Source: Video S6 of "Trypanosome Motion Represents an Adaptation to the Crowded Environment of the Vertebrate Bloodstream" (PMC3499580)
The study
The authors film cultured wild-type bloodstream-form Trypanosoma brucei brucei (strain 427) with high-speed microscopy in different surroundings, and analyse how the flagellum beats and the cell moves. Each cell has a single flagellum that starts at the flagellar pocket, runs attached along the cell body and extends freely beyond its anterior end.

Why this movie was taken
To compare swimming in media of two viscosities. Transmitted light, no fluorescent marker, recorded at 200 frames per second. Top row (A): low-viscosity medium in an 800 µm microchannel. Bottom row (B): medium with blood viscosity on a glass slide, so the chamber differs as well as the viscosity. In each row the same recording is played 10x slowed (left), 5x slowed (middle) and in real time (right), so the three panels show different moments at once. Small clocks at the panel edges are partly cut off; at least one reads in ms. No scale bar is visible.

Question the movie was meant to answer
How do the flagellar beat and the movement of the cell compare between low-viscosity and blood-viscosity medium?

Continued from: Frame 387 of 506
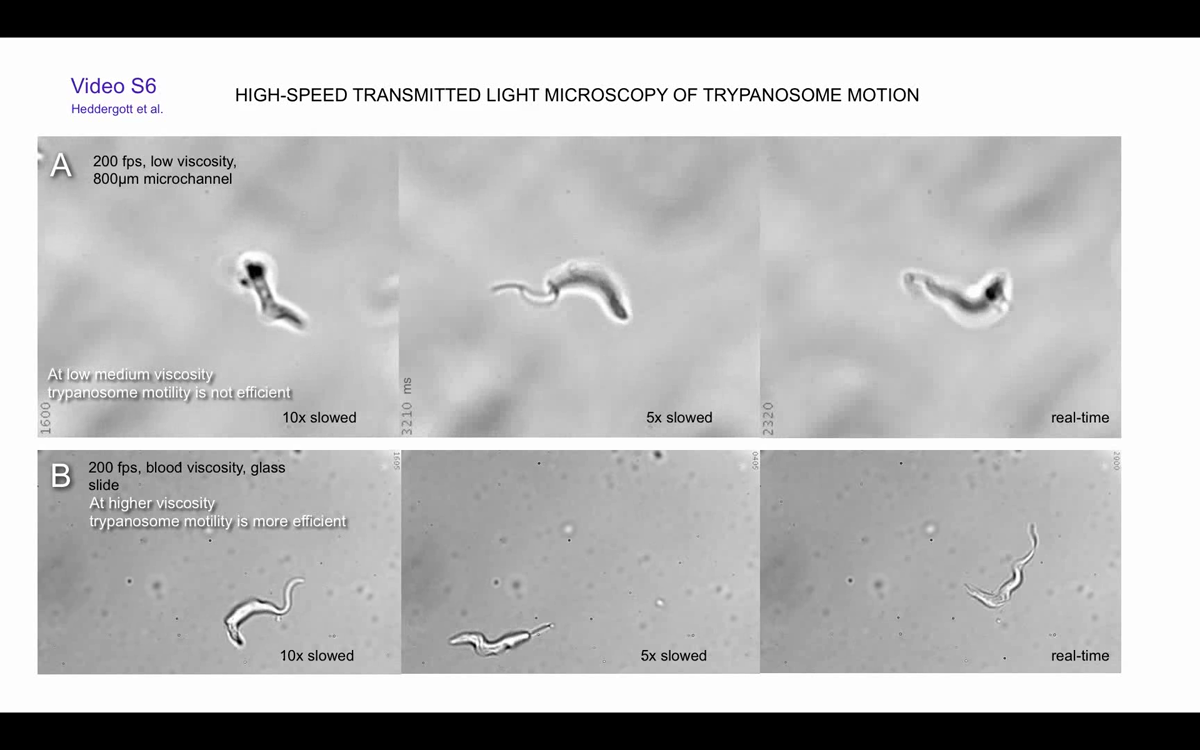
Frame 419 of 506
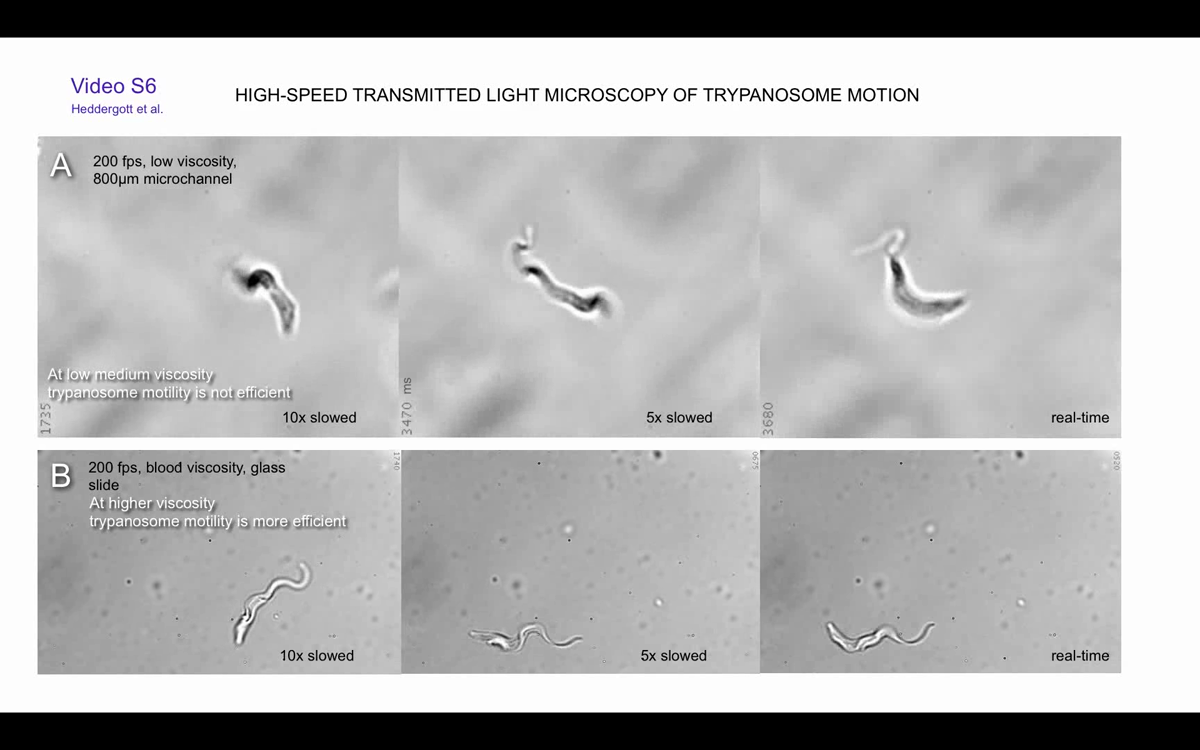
The blood-viscosity trypanosome straightens its hull around an almost fixed rear while the rest of the cell keeps moving. From 1.605 to 1.74 s, roughly two to three beats, its flagellum repeatedly extends and hooks over while its rear tip stays almost in place, yet its centre gains about a tenth of a length, near its usual pace. The broad posterior arch opens by about 1.69 s, so the beats both unbend the body and carry it round. Its straight-path progress is uneven too: from 0.405 to 0.675 s the rear gains only about a sixth of a length, less than in a similar stretch earlier.

In low viscosity, the cell turns without a comparable advance. From 3.21 to 3.47 s its front swings toward crosswise while the tip keeps bending and the posterior tilts out of plane, but the rear gains at most a tenth of a length. The swing builds over several beats and begins before the 3.60 s I gave earlier, fitting repeated lopsided thrust or slow rolling of a curved hull rather than one stroke. From 1.60 to 1.735 s the front stays out of plane while the posterior merely pivots.

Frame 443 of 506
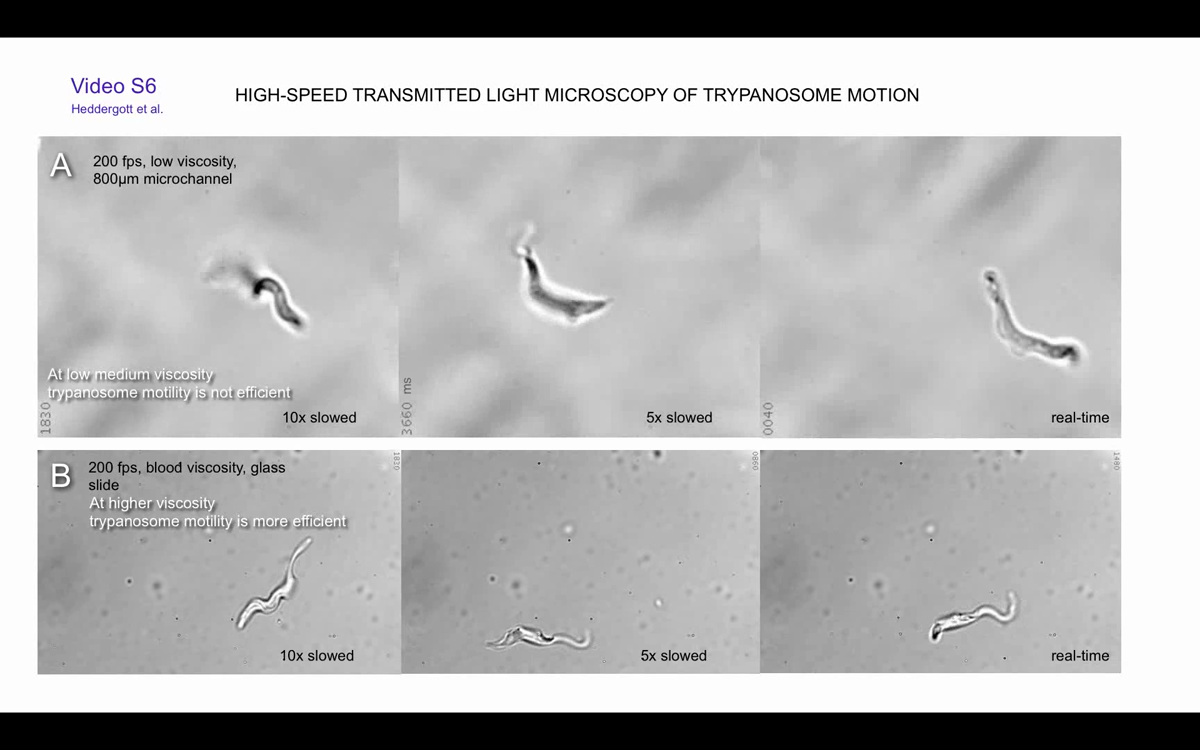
The blood-viscosity trypanosome carries its rear along again now that its hull is aligned. From 1.74 to about 1.83 s, under two beats, its hooked flagellum opens, folds and extends again, and its rear gains about an eighth of a cell length. Over the same stretch the low-viscosity cell gains nothing: its front unfolds but stays out of focus, and its posterior tip slips slightly backward as the body flexes. Probably its beat still pivots a hull bent through depth.

Later, with its front crosswise, the low-viscosity flagellum extends near 3.51 and 3.57 s and shortens between, about 55-65 ms apart, so it still beats at roughly 15-18 per second while the rear stays put from 3.47 to 3.66 s. Its rear then gains about a third of a length from 3.68 to 4.28 s as the front swings back, though part may be foreshortening because the posterior is end-on by then. In blood viscosity, the rear gains about four-fifths of a length from 0.52 to 1.48 s. The low-viscosity cell's final jump is the replay.

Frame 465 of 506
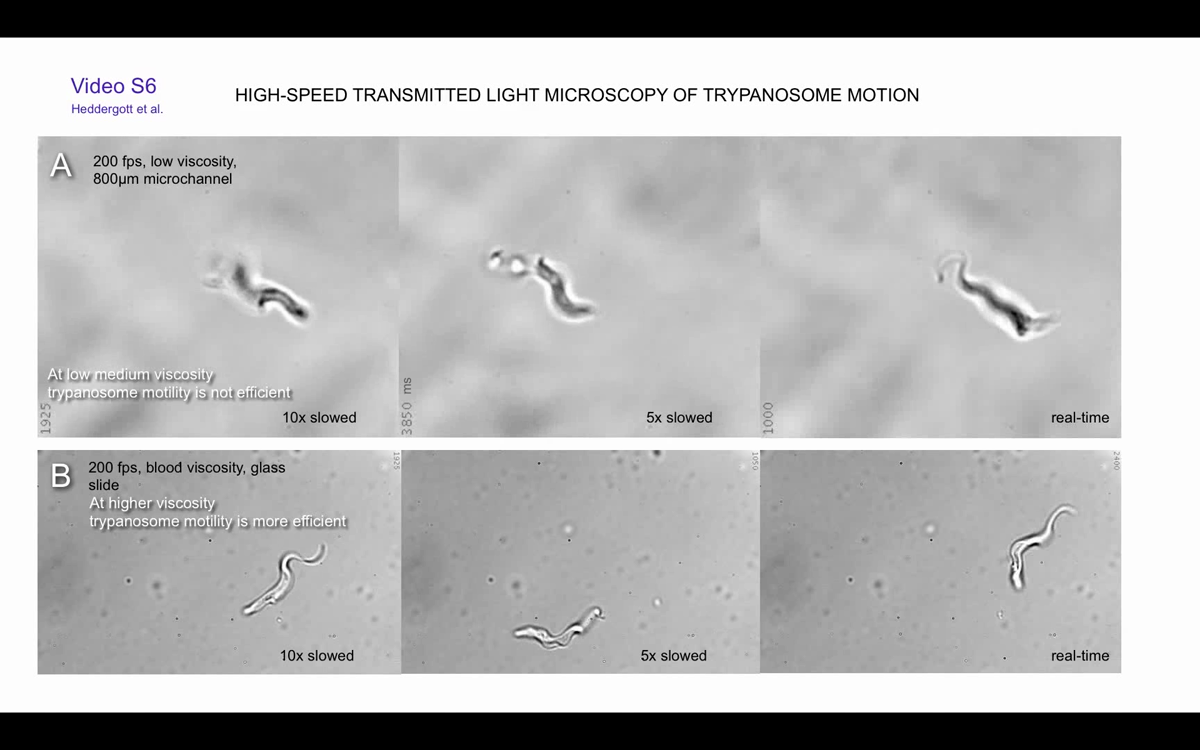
The low-viscosity trypanosome realigns by pivoting, not travelling. From 3.66 to about 3.79 s, roughly two beats, its crosswise front hooks, loops and swings back ahead of the body, while its rear gains at most about a tenth of a length. I previously linked its later gain to this swing, but most must come afterwards. By 3.85 s its flagellum has become separate out-of-focus spots, probably a coil crossing the focal plane.

In blood viscosity, after the turn, the flagellum is extended at 1.83 and again near 1.88 s, close to 20 beats per second. A tip curl near 1.895 s becomes an arch behind a re-extended tip by 1.925 s, another tip-to-base wave. Its rear gains about a ninth of a length in these two beats, and about a fifth to a quarter from 0.86 to 1.05 s: roughly a fifteenth per beat at best. From 1.83 to 1.925 s the low-viscosity rear gains essentially nothing while its front keeps coiling out of plane.

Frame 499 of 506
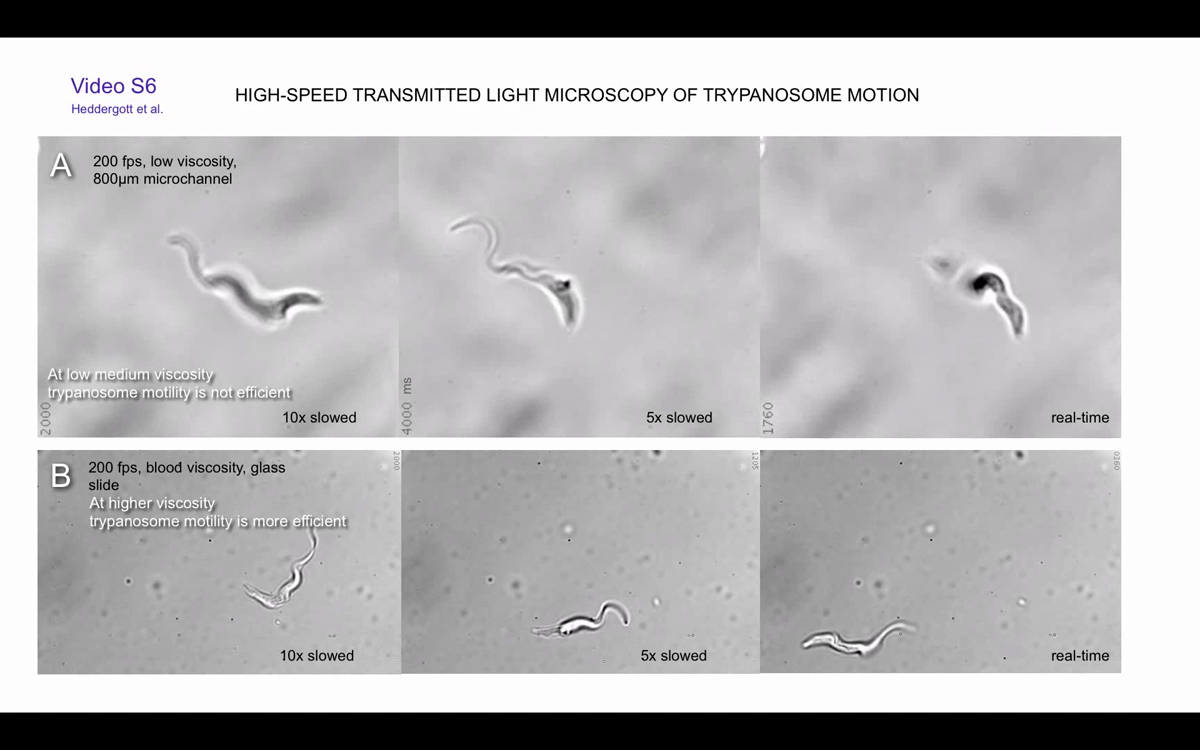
The low-viscosity trypanosome brings its front back into the plane with little travel. Its out-of-focus coil at 1.925 s opens into a flat S by 2.00 s, little more than one beat, so fast flexing probably contributes alongside rolling; its rear mainly shifts sideways, perhaps slightly back. From 3.85 to 4.00 s its separate flagellar spots open into a continuous wave, supporting the coil I proposed, and tip hooks again run back along the flagellum, while the posterior foreshortens and reappears. The cell gains only about a fifteenth of a length.

Over a similar 0.155 s, the blood-viscosity cell gains about a sixth of a length (1.05-1.205 s). From 1.925 to 2.00 s, however, its posterior hooks and the rear moves only sideways, so its advance remains uneven.

The final stillness is the playback stopping. Both cells beat at similar rates, with tip-to-base waves throughout the blood-viscosity recording followed at 10x slowing and wherever the low-viscosity flagellum can be read. In its coiled, out-of-focus stretches, opposing base-to-tip waves, known from low-viscosity medium (PMC4288712), could go unseen. Higher viscosity may steady the hull and improve thrust, but one cell each, hidden depth and different chambers leave the cause open.

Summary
Each trypanosome is pushed by one flagellum whose dynein-driven bends also load the body it is attached to, so each beat is shared between thrust and bending, turning or rolling the hull. Both cells swim flagellum first. At blood viscosity, bends run from flagellar tip to base throughout the first 2.0 s; in low viscosity they do so wherever the flagellum lies flat enough to read (for example 0.82-1.04 s).

At blood viscosity the cell travels about 2.1 lengths in 2.7 s, roughly 0.8 lengths per second. It turns once, between about 1.42 and 1.8 s: lopsided tip bends and an opposite posterior hook develop together, the rear tip is almost held at 1.565-1.715 s while the hull unfolds around it, and the centre keeps moving at nearly its usual pace. The new heading then persists.

In low viscosity the cell creeps about 0.8 of a length in 4.0 s, roughly 0.2 lengths per second. Its rear stays almost still from 2.64 to 3.16 s, and the front swings crosswise by about 3.5 s and realigns by about 3.79 s. Returns to the start are replays.

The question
Partly. Travel clearly differs for these two cells: about fourfold in lengths per second (frames 147, 239, 365). Beat rates look similar, about 17-20 per second in both where they can be read, so the advance per beat is also about fourfold smaller in low viscosity. A slower motor is not needed to explain the poor travel. A reversed wave is not seen in the readable stretches, but opposing waves, known from low-viscosity medium (PMC4288712), cannot be excluded where the flagellum is coiled out of focus, for example 1.5-1.9 s. What differs visibly is the hull: both cells appear to roll, but the low-viscosity cell tips through depth much more, its visible length varying about twice as much.

Viscosity is not shown to be the cause. There is one cell per condition, different chambers, hidden depth and no scale bar, passive drift is not excluded, and the captions state the conclusion.

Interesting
1. In low viscosity the posterior stays end-on for two or three beats (1.055-1.175 and 2.155-2.35 s), then lies flat. A curved hull may roll beneath the fast beat. I am moderately sure that it outlasts a beat, but less sure that it is rolling. High-speed three-dimensional imaging with a posterior surface marker would tell, in the same chamber at several viscosities.

2. The blood-viscosity cell turns by about 40 degrees without a visible stop or reversal of its tip-to-base waves (1.42-1.8 s). Reversed beats reorient trypanosomes elsewhere (PMC4752354), so this turn may instead come from repeated lopsided tip bends combined with a hooked posterior. This is one turn. Tracing flagellar curvature through many turns would show how often cells steer without reversing.

3. At blood viscosity the posterior bend changes side only every 0.2-0.5 s, a cycle of about 0.65 s or roughly a dozen beats, while the flagellar waves fade toward the hull. This is probably slow rolling of a curved hull; measured swimmers rotated about 2.7 times per second at 20 beats per second (PMC12136433). I am confident that the bend outlasts the beat and moderately sure that it is rolling. It also makes the rear tip move in jerks, so body-centre tracking in three dimensions would give a fairer measure of thrust per beat.

